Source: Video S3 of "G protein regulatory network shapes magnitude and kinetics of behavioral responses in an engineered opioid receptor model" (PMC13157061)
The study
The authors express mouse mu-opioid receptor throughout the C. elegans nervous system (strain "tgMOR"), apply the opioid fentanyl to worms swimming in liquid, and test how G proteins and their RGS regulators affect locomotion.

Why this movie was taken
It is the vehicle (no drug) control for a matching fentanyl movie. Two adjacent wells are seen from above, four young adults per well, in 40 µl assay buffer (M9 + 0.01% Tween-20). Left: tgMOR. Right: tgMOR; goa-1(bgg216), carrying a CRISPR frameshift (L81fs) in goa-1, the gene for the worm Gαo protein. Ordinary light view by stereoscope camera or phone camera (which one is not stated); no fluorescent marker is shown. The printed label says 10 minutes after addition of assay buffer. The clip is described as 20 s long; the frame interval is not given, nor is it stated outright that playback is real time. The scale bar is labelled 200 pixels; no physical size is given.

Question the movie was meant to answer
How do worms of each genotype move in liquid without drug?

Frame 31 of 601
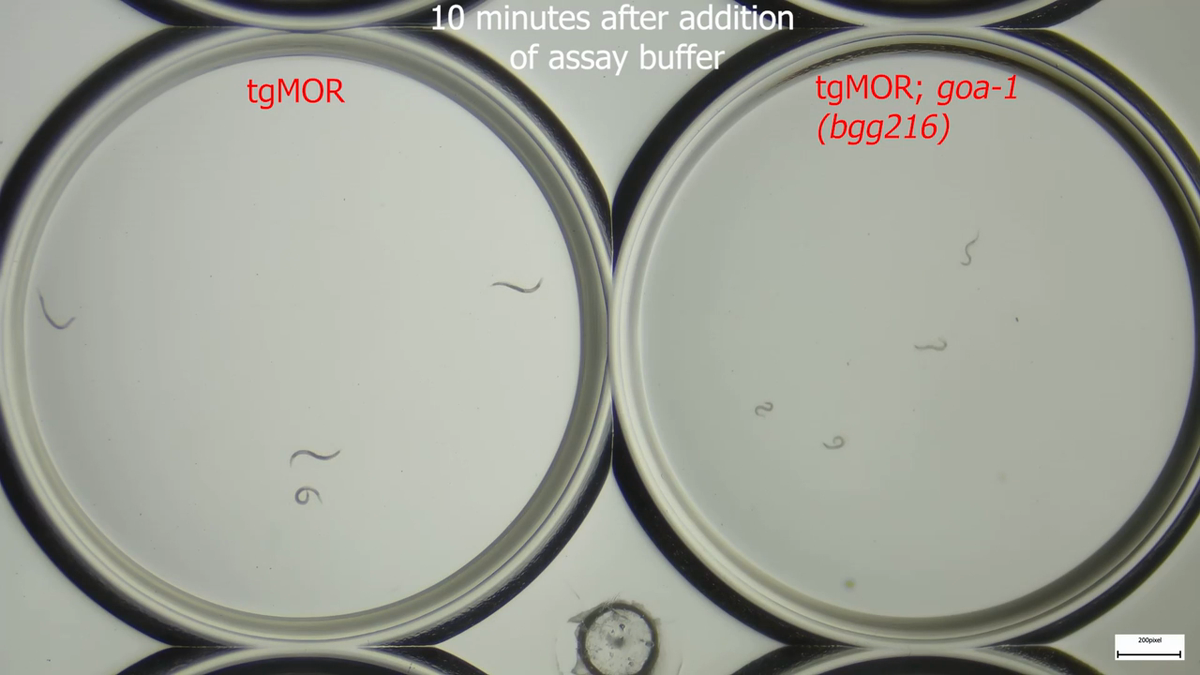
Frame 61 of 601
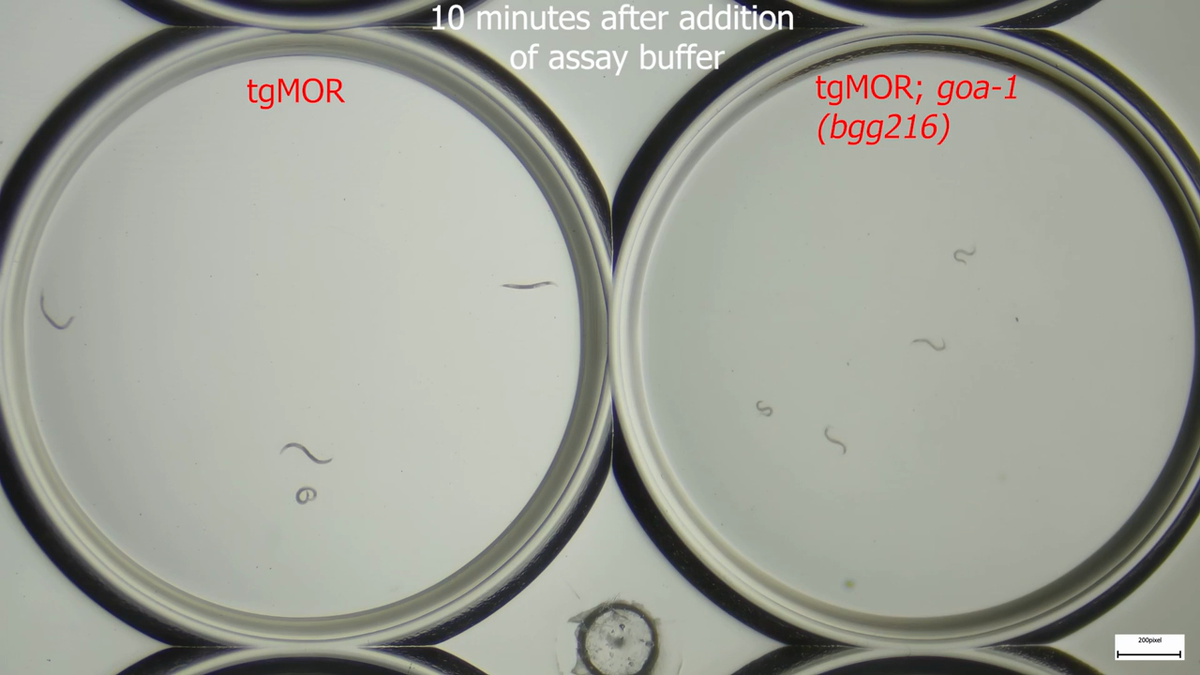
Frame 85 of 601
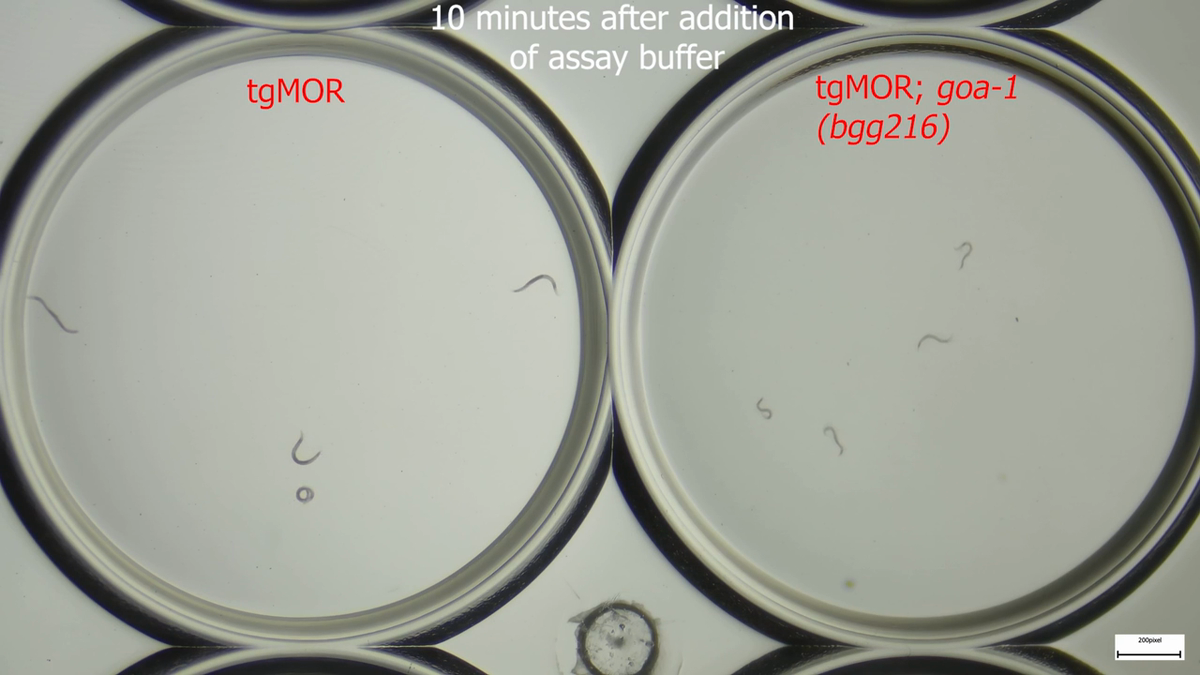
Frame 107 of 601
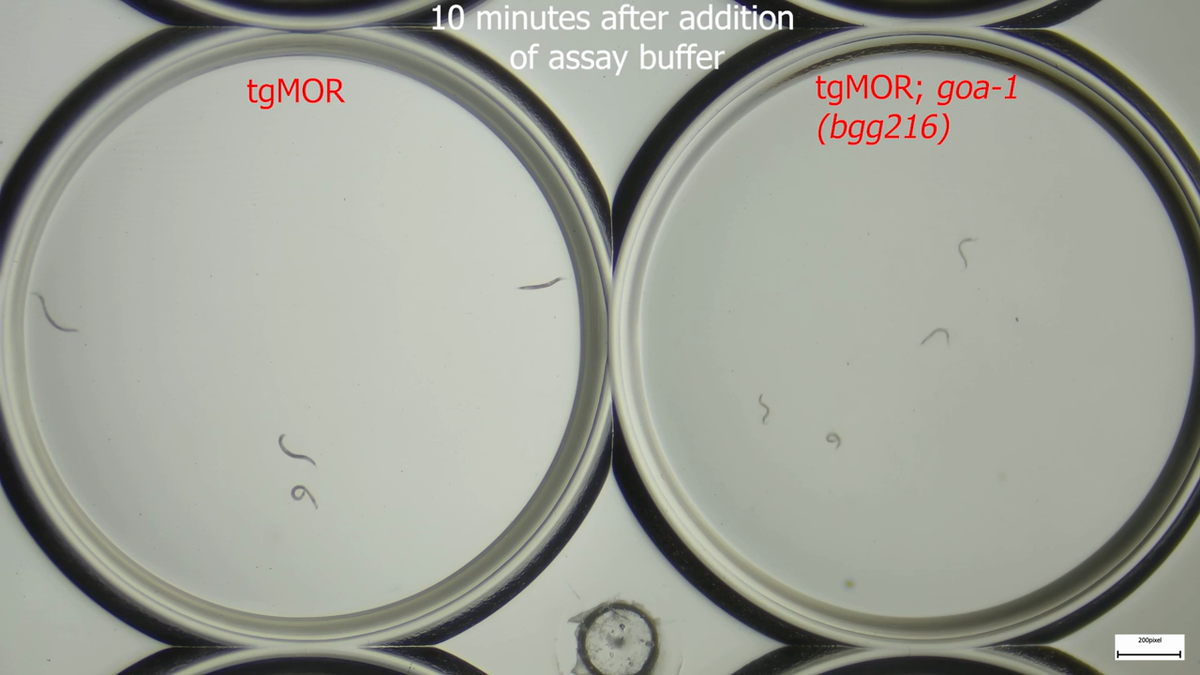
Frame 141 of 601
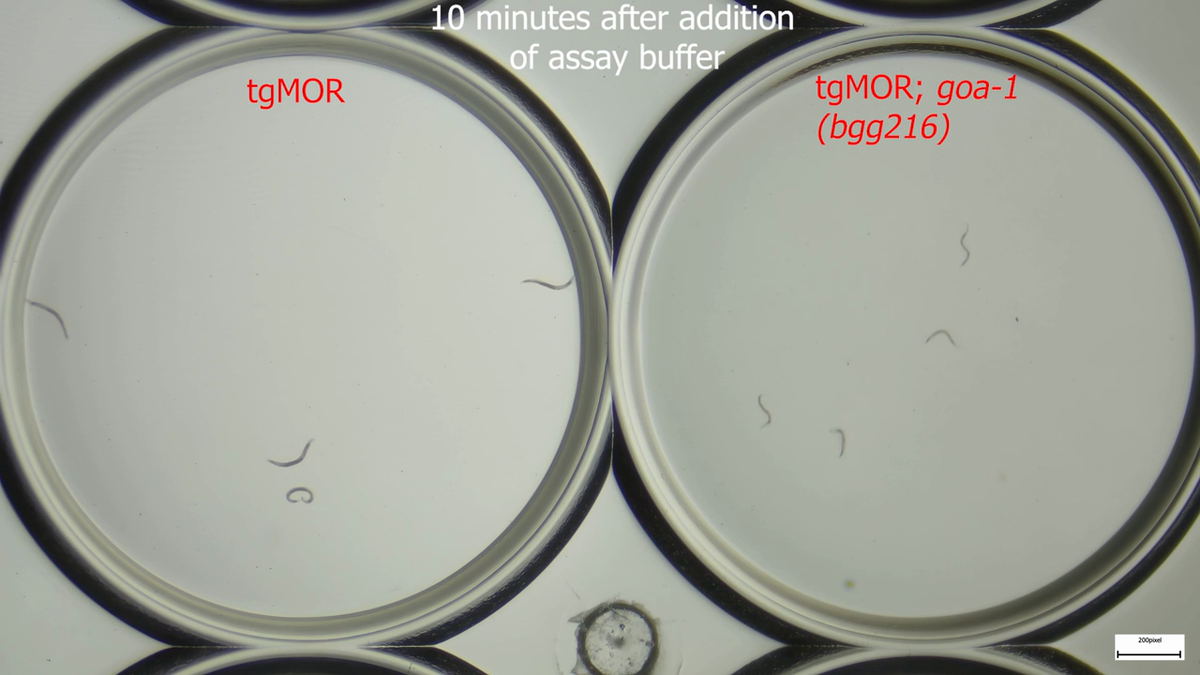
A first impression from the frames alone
Goa-1 swimmers repeatedly switch swimming direction; the three tgMOR swimmers do not. Seen: the uppermost goa-1 worm passes bends from its trailing end at about 23-67, 139-179 and 245-273, slips backward, coils, then swims forward. The central worm does the same at 389-443 and closes into a figure-eight. In the tgMOR swimmers, bends keep one direction of travel for the whole clip. Known: crawling worms chain reversal, omega turn and forward movement, and crawling goa-1 mutants reverse more often. Inference: without drug, Gαo loss destabilises the forward state in liquid too, so the full crawling reorientation sequence runs during swimming. A thrash count would miss this.

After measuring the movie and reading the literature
Worms lacking Gαo keep swimming backwards in bouts
In a drug-free control film, at least three of four swimming worms that lack the brake protein Gαo flip their body wave and swim tail-first for about half a second to two seconds at a time, while none of seven scorable drug-free comparison worms with normal Gαo in two films did so.

A swimming worm normally sends bends from head to tail. The question was whether worms lacking Gαo, without drug, repeatedly send them the other way.

What could not be tested comes first. There is no rescue, no receptor-free goa-1 strain, no second allele on film and one well per genotype per movie. The cause is therefore inferred, and the cells are unknown.

Reversed swimming itself is real. In 3 of 4 goa-1 worms, and probably the fourth, waves run from the trailing end. The upper worm does it three times (19-63, 135-169, 245-269); two of the switches into reverse occur inside unbroken tracks. Its paler head end never changes, and it slips tail-first in every reversed bout and head-first in every forward one. The central worm does it once, then makes a figure-eight; the left worm does it once, at the end. Both barely slip backward. The lowest worm is doubtful: one of its two bouts slips the wrong way. So 'repeatedly' is secure in one worm only.

None of the three scorable tgMOR worms switches. The fourth is curled and unscorable, and two of the three follow the wall. Four vehicle tgMOR worms in Video S5, some in open water, also show no sustained reversal. The count is 3 or 4 of 4 against 0 of 7 (p = 0.024 by hand or 0.003); it weakens to 0.067 if the doubtful worm is dropped from the positives and the curled one is assumed to reverse. In S4, under fentanyl, two goa-1 tracks reverse again.

Evidence against a Gαo-specific effect is that one vehicle egl-10 worm reverses for nearly four seconds, although loss of EGL-10 should raise Gαo signalling. Wild-type worms also swim backward in about 15% of 30-s trials, 1-2% of the time. What stands out here is the frequency, about 13% of scorable time.

The first reader's stronger idea fails its one available test. The order reversal, coil, forward appears in two worms, but heading changes by only 8 to 37 degrees, so no full reorientation is shown. Forward goa-1 waves are also slower than those of tgMOR, so a broader motor defect may contribute.

The parts of the paper read report size and speed, not wave direction; the image of Fig. S2 was not opened. On agar, goa-1 mutants are known to reverse and coil more (PMC8947233). What is left as new is the swimming version: a small-sample new case of a known kind.

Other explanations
1. End misassignment or body roll (about 3% for the upper and central worms; higher for the lowest). Against: direction flips inside unbroken tracks, same pale end, tail-first slip. For: slip is weak in the central and left worms, and the pale-end test fails near the wall.
2. Ordinary reverse swimming caught by chance (about 12%). For: wild type does it at times, an egl-10 worm does it, and two of the four goa-1 worms here show one bout only. Against: 3-4 of 4 goa-1 worms, again in S4; 0 of 7 vehicle tgMOR.
3. Well position or contact (about 10%). For: two of three tgMOR swimmers follow the wall; some S4 goa-1 worms touch. Against: S5 tgMOR worms swim forward in open water; S3 goa-1 worms reverse without touching.
4. General motor defect, small size or background mutation in the bgg216 line (about 15%). For: forward goa-1 waves are slower (mostly 0.4-0.9 against 1.1-1.6 BL/s); only one allele is filmed.
5. Interaction with the receptor transgene. Both wells carry it, so it cannot explain the difference alone; interaction untested.

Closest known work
Nearest for the gene: PMC8947233 (passages read): goa-1 null, S47G and A221D crawl faster, reverse more per minute and spend more time coiled. Same gene and behaviours; differs in being crawling.
Nearest for the behaviour: PMC4102393, CeleST (passages read): wild-type adults swim backwards in about 15% of 30-s trials, 1-2% of time; glr-1 mutants reverse more often. Same kymograph signature; a keyword search for goa-1 in it returned no goa-1 data.
PMC9957173 (passages read): R209H and E246K crawlers reverse and coil more; proposed cause is more glutamate onto AVA.
PMC13204887 (passages read): reversal rate of goa-1 variants on agar.
PMC12325306 (keyword search only): no match.
Left as new: backward bouts in swimming goa-1 worms, with little heading change. Searches showed no title or opening reporting this; the search is limited.

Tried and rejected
Curled tgMOR worm: closed loops, unscorable, left out and not counted as non-reversing. First S4 tracking merged three touching worms; replaced by unmerged fragments. An apparent switch in an S5 tgMOR worm at 245-289: the montage shows a pale-head curl, then forward waves with ends swapped by the tracker, so rejected; this is a judgement by eye. Egl-10 worms B and C in S5 have ambiguous heads and are not counted; C reads as reversed for 7-285 by the pale-end test but its contrast may be unreliable. Fentanyl-treated egl-10 in S6 hardly move. Greater bend depth and slower waves as marks of reversal: overlap with forward bouts, so not claimed. A check returned nothing and was rerun.

